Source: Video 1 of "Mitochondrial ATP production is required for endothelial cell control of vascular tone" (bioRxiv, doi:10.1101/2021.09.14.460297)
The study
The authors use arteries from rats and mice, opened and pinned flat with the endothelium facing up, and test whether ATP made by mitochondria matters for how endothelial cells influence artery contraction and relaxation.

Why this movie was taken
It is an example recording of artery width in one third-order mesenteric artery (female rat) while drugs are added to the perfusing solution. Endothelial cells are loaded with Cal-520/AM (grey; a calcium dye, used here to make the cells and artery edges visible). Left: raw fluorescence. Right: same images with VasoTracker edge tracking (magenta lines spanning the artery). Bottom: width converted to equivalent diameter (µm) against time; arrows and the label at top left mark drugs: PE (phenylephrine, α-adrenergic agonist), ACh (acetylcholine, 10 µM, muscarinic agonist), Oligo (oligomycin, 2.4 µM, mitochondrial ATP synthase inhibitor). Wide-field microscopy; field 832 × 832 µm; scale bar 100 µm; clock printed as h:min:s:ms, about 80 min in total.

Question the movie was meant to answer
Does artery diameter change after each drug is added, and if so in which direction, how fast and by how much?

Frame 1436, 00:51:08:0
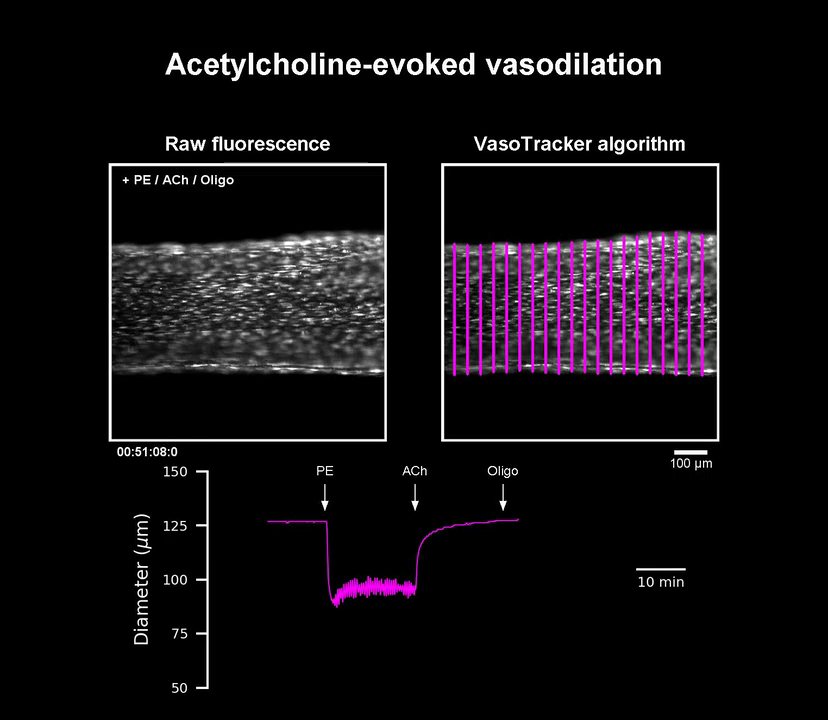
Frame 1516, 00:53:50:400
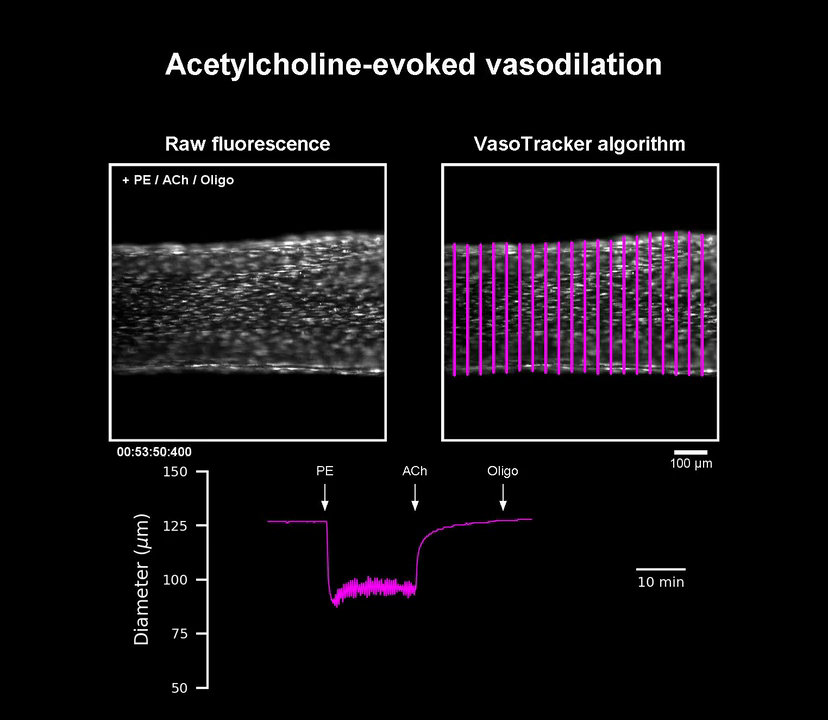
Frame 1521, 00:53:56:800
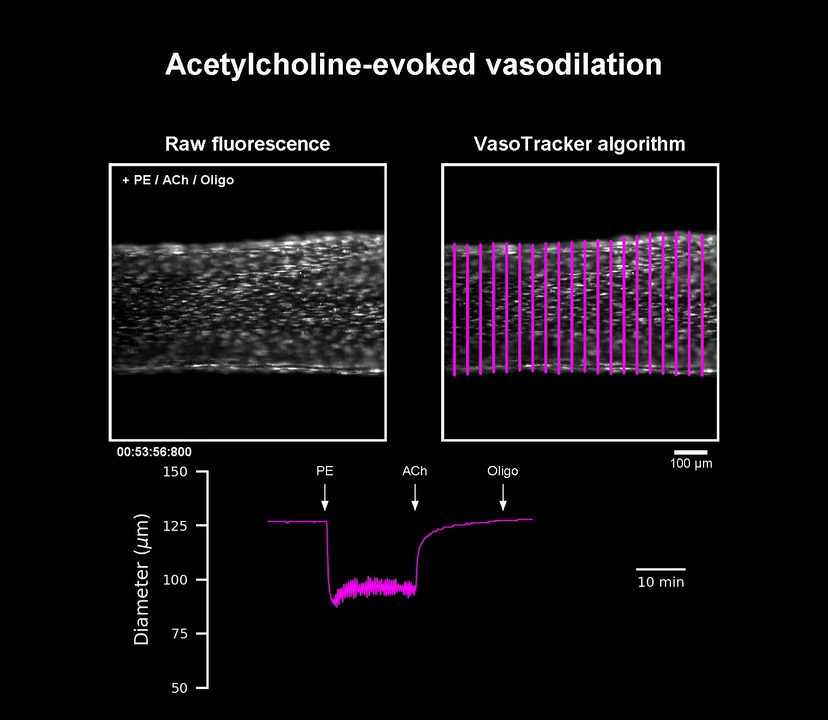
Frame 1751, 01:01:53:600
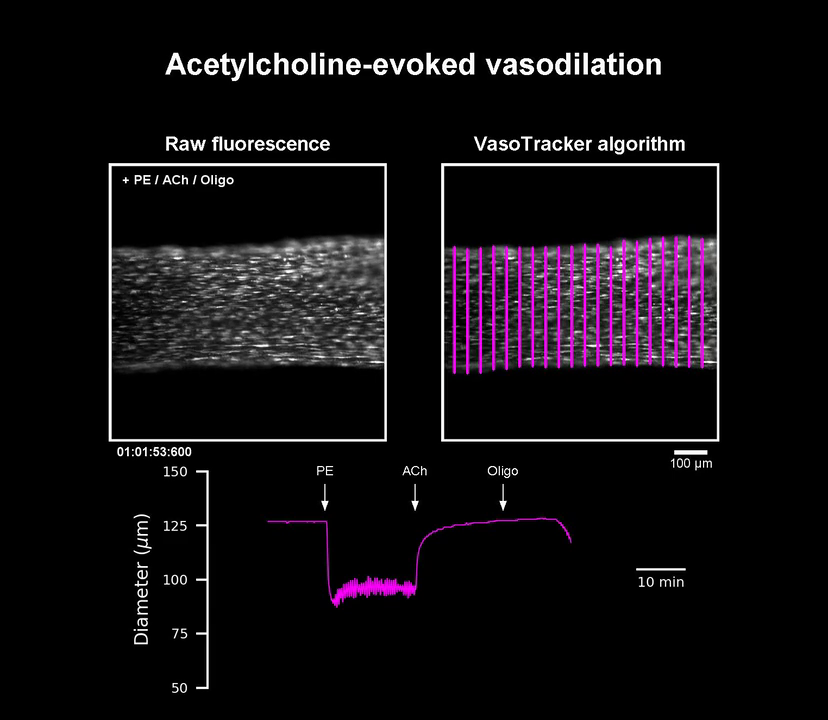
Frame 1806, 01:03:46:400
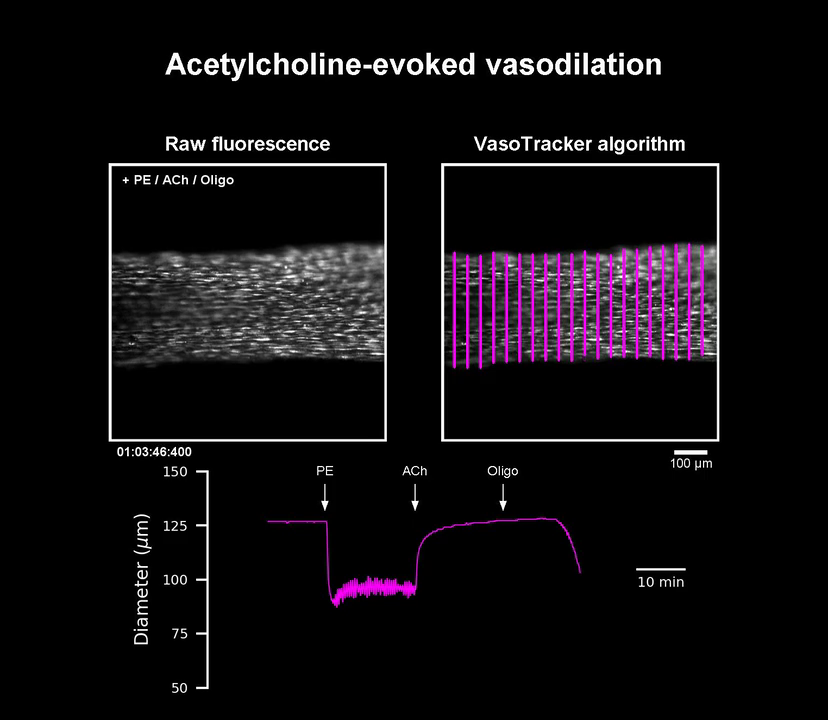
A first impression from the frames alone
Endothelial calcium flashes stop about seven minutes before the muscle loses its relaxation. Seen (counts from the notes): about ten flashing cells per sampled moment fall to about one near 52 min, while diameter holds near 128 µm until shortly before 59 min. Inference: either relaxation outlasts the calcium events (persisting cGMP, slowly decaying hyperpolarization, slow muscle re-activation), or a low, non-flashing endothelial calcium level sustains it until a second step fails. Ordinary washout of NO or EDH would be expected to take seconds to a few minutes, so a lag this long is not explained.

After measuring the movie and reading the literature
Calcium flashes fade minutes before artery contracts
In one rat artery, brief calcium flashes in the lining cells almost disappear at about 52 min while the artery stays wide until about 57-59 min, a delay that slow fading of a very strong relaxing signal could explain but that nobody has tested here.

First, what is missing: this is one artery and one drug addition, with no ACh washout or atropine control, no NO, cGMP or voltage reading, and no verified drug arrival. The cause of the lag is untested.

What is seen is solid. While PE and ACh are present, a minority of endothelial cells flash. In equal 3.5-min windows, 40 of 300 tracked spots flash before the movie's oligomycin label, 42 of 300 just after it, 2 of 300 at 52.2-55.7 min and 8 of 300 at 55-58.5 min. The fall is present at four thresholds. Of the 42 spots, only 2 flash again in the next window, whereas 26 of 40 did so earlier. Transplanted flashes are recovered in 78 of 127 cases against 13 without, so dimming is not the cause. Width from raw edges is flat to about 57 min, sags slowly, and breaks at 58.7 min. The reader's seven minutes is right for the sharp contraction; the sag begins after about five. "Stop" is too strong, because weak flashes partly return before the contraction, at about the resting artery's rate.

The claim that the lag is unexplained is only partly supported. The artery was at its ceiling width under a strong ACh dose, so relaxing drive could fall unseen, and published cGMP decay constants of 23-99 s (PMC3395022) make a few minutes plausible. Mean fluorescence also falls fast until 54.3 min, as a draining calcium plateau would. My own check weakens that point: flashing and non-flashing spots fall alike (17.6 and 16.8%), the strip edges fall 11-12%, and part of the drop is a step at a brightness glitch. If it is optical, the muscle side must account for all 5-7 min.

Drug timing is a serious caveat. The movie marks oligomycin at 48.0 min; Fig 1D, the same recording, draws it near 55.6 min and labels a still at about 51.4 min as ACh without oligomycin. On that timing flashes faded before the drug. Fig 4A's markers are visibly minutes off and flash loss is the known oligomycin effect, so I favour the movie, but whole-field glitches at 52-54 min leave a handling event open.

Contraction lags of about 4-10 min appear in Figs 2 and 4. Videos 2, 4 and 5 show calcium loss before/after. Nearest paper: PMC9909368, the published version, which does not align the two in the passages read. New is only the timing within one artery.

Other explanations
1. A relaxing state that outlasts endothelial calcium (persisting NO synthase activity, slow hyperpolarization). For: the 5-7 min lag itself, and doubt that the fluorescence fall is calcium. Against: ceiling width and slow cGMP decay may suffice; weak flashes return to about the resting rate; nothing measures it. About 0.17.
2. Timing or handling: a perfusion or optical event at 51-54 min ended the flashes and oligomycin came later. For: Fig 1D, the same recording, draws oligomycin about 25.5 min after ACh (clock ~55.6 min) and labels still 3 (~51.4 min) PE/ACh, against the movie's 48.0 min; glitches at 52.3-54.1 min; uniform dimming. On the figure's timing flashes ended before the drug. Against: Fig 4A draws its PE arrow about 4 min and ACh arrow about 3 min after the width responses, so figure markers are loose; flash loss is the known oligomycin effect; flashes are almost absent at 68-80 min. About 0.22.
3. Residual non-flashing endothelial calcium sustains relaxation until it too fails. Not measurable, since absolute calcium is unknown. About 0.08.
4. Bleaching, defocus or failed detection. Against: flash loss holds at four thresholds, injection control, abruptness, stable sharpness. About 0.03.

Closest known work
Nearest: PMC9909368, the published version of the source (opened, keyword passages): oligomycin reverses ACh dilation and blocks IP3-mediated endothelial calcium, and does not change basal calcium. Different: calcium and width are not aligned in time. Left as new: flash loss and contraction timed in the same artery, n = 1. PMC6341391 (opened, keyword passages; same group): mitochondrial inhibitors reduce endothelial IP3 calcium activity; oligomycin alone leaves store content unchanged. I read no width measurement in those passages. PMC3395022 (opened, keyword passages): NO-pulse kinetics, cGMP decay tau 23-99 s, NO dilation half-width ~150 s in cerebral arteries; no oligomycin in those passages. PMC6891240 (abstract listing only): peroxide depolarizes mitochondria and inhibits IP3-evoked endothelial calcium.

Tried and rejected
Frame-difference activity was contaminated by whole-field glitches and was replaced by per-spot relative detection with glitch frames removed. A draining calcium plateau was my leading support; testing it by cell and region weakened it (uniform fall, edges too, step at a glitch). A drug front along the strip: last flash against position r = 0.28 in 30 spots, inconclusive. Flash rates during PE were discarded (8.2 positive, 11.7 negative excursions per frame, from motion), as were rates after 59 min. Absolute calcium was not inferred: display scaling and dye loss are unknown. Searches found no paper timing endothelial calcium loss against return of tone under oligomycin.

